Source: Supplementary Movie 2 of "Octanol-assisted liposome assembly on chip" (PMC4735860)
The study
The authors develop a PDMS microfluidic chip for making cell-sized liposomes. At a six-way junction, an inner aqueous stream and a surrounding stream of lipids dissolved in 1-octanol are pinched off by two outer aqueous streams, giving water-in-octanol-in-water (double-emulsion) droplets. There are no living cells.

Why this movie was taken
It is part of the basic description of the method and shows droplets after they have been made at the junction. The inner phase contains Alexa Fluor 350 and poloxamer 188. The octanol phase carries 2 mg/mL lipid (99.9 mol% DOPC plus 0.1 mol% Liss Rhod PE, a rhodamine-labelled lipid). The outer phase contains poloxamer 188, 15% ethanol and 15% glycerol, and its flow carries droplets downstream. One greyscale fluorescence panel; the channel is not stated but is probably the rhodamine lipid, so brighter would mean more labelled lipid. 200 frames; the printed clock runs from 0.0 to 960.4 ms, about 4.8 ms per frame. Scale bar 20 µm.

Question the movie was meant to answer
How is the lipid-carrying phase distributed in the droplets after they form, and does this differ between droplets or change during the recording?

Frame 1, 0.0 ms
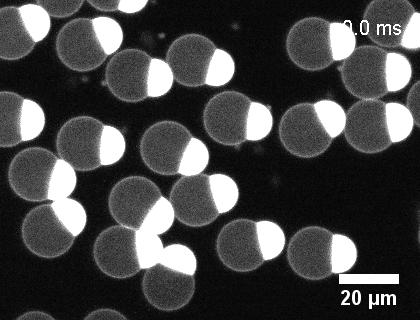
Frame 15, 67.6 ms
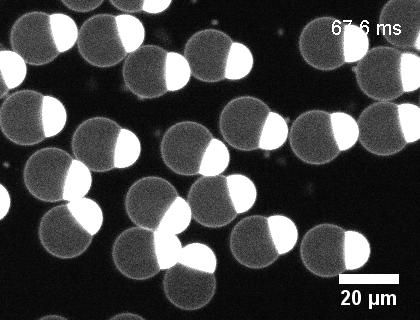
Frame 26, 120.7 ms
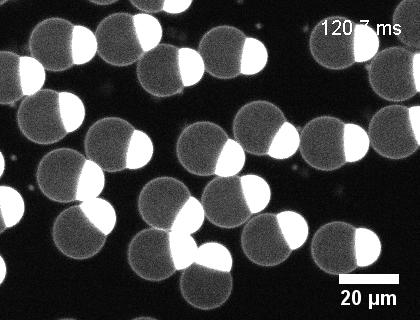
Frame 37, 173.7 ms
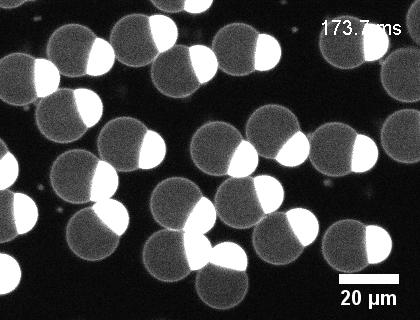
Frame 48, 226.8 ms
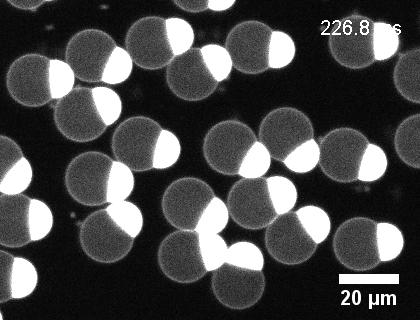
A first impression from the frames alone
Dewetting creeps at a rate that seems to fall with droplet age, as if approaching a partly wetted resting shape. Every fully visible droplet already has one cap with a sharp corner at the core. The earlier notes found all 13 long-tracked droplets moving their cap outward, typically by about 0.3 µm. Newly arrived droplets moved most, one by over 1 µm, and downstream ones barely changed. The pattern suggests relaxation towards a finite contact angle, with a later separate step needed for pinch-off. Dewetting at a constant rate would not give it. Metastability is inference, since the movie ends before any detachment and tilt could mimic some outward shift.

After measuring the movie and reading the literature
Octanol caps bulge outward; slowing is unproven
In 15 of 17 tracked droplets the oil cap narrows while moving outward, as the authors described, but this one-second movie does not show that the motion slows towards a resting shape.

The test that would settle this question, one isolated droplet followed from pinch-off to detachment, cannot be run on this movie, and the nearest substitute, comparing each droplet's first and second half, came out negative (p=0.76 for position, 0.46 for width).

The droplets are water cores carrying a cap of lipid-laden octanol. As a bilayer zips up around the core, octanol should be squeezed into the cap, which bulges out and eventually detaches. The first reader proposed that bulging slows with age towards a partly wetted resting shape.

The bulging is real. Centre-to-centre distance grew in 13 of 14 droplets with free caps, by a median 0.41 µm. Cap width, which needs no core fit and hardly responds to tilt, shrank in 15 of 17 at about 0.5 µm/s, and in 16 of 17 at a higher threshold. Tilt or bleaching alone therefore cannot explain it. The geometry is imperfect: the inner face moves more than constant cap volume predicts, and contacts corrupt some tracks.

The slowing is weak. Narrowing averages 1.26 µm/s near the upstream edge and 0.24 far downstream, but resampling whole droplets gives an interval that just touches zero, and the trend is not significant without the entry strip. Five of 14 droplets fit a saturating curve clearly better than a line, with different end values; nine do not. One downstream droplet is among the fastest. Cap widths at one position already span over a micrometre, so position is a poor clock.

Other movies do not decide it. In Movie 3, one droplet in other lipids without ethanol goes from a flat stretch of about a second to about 146 degrees and detaches (Fig. 2c); its early swings are mostly tilt. In Movie 5 a pocket stays attached for minutes. Extrapolating the median angular rate would finish in about half a minute, whereas the paper reports minutes, so a slower phase may follow. That is inference.

The source paper already states that the pocket grows outward and the interface shrinks. Stalled, partly dewetted states with a later barrier are published for octanol droplets (PMC13102286) and hexanol/paraffin droplets (PMC13014223), and a finite-angle equilibrium is modelled (PMC6189964). What remains new is only a sub-second creep rate.

Conclusion: creep is seen, in these droplets and this recording; deceleration is suggestive at best; metastability and mechanism are untested.

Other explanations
1. Real deceleration towards a metastable partly wetted shape (about 15%). For: faster near entry; mean width rate beyond x=270 not distinguishable from zero (p=0.41); flat stretch in Movie 3. Against: paired halves negative, droplet 2 fast late, no common end shape.
2. Deceleration towards a slowly drifting quasi-equilibrium set by solvent or lipid redistribution (about 10%, overlaps with 1, not separable here).
3. Tilt as sole cause of the creep: unlikely (<5%). Cap width shrinks in 15/17 and face curvature hardly changes. Tilt does dominate early Movie 3, where d goes 27 to 21 to 27 px with a whole disc overlapping the core.
4. Neighbour contact biasing fits: real in some tracks (droplet 12 near x=180, droplet 14 while touching), but not the cause of the width fall in free-cap frames.
5. Bleaching or saturation drift: core haze falls roughly 2-6% in most tracks, up to 9%; narrowing is equal at thresholds 160 and 230. Minor.
6. Left-edge or entry effect as source of the apparent slowing: not excluded; without x<80 the trend is not significant.
7. In-plane rotation setting the rate: no correlation (p=0.22, 0.34).

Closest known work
Nearest: PMC13102286 (Lab Chip 2026, passages opened): octanol/P188 double emulsions; partly dewetted states that persist for days at 0.1% P188, some completed by centrifugation over a kinetic barrier. Same idea of a stall plus second step; it times populations, not single-droplet shape.
PMC13014223 (Small 2026, passages opened): hexanol/paraffin oil; low then high budding angle, levelling off over minutes, final step needs external force. Differs in solvent and timescale.
PMC6189964 (2016, passages opened): model of a partly engulfed equilibrium and dewetting time; no bilayer.
PMC4735860 (source, opened): outward growth, no rates.
PMC7322398, PMC8609574: seen in search only.
Left as new: only the sub-second, per-droplet creep rates (about 0.5 µm/s), a quantification rather than a new phenomenon.

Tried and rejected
Unfiltered track slopes mixed in contact-biased fits. The face-to-tip ratio as a tilt test was set aside because both share the fitted core centre. Exponential fits were not taken as a plateau: time constants far shorter than residence time, unequal end values, or collapse to a line. The first width script failed and was replaced. Movie 1 crescent thickness with distance (4.0, 7.5, 11.2, 13.5, 15.2, 15.9 px) flattens, in the direction of slowing, but distance is not age there, caps are saturated and less octanol is present. Movie 3's early rise in d was rejected as dewetting because it reverses with the cap overlapping the core.

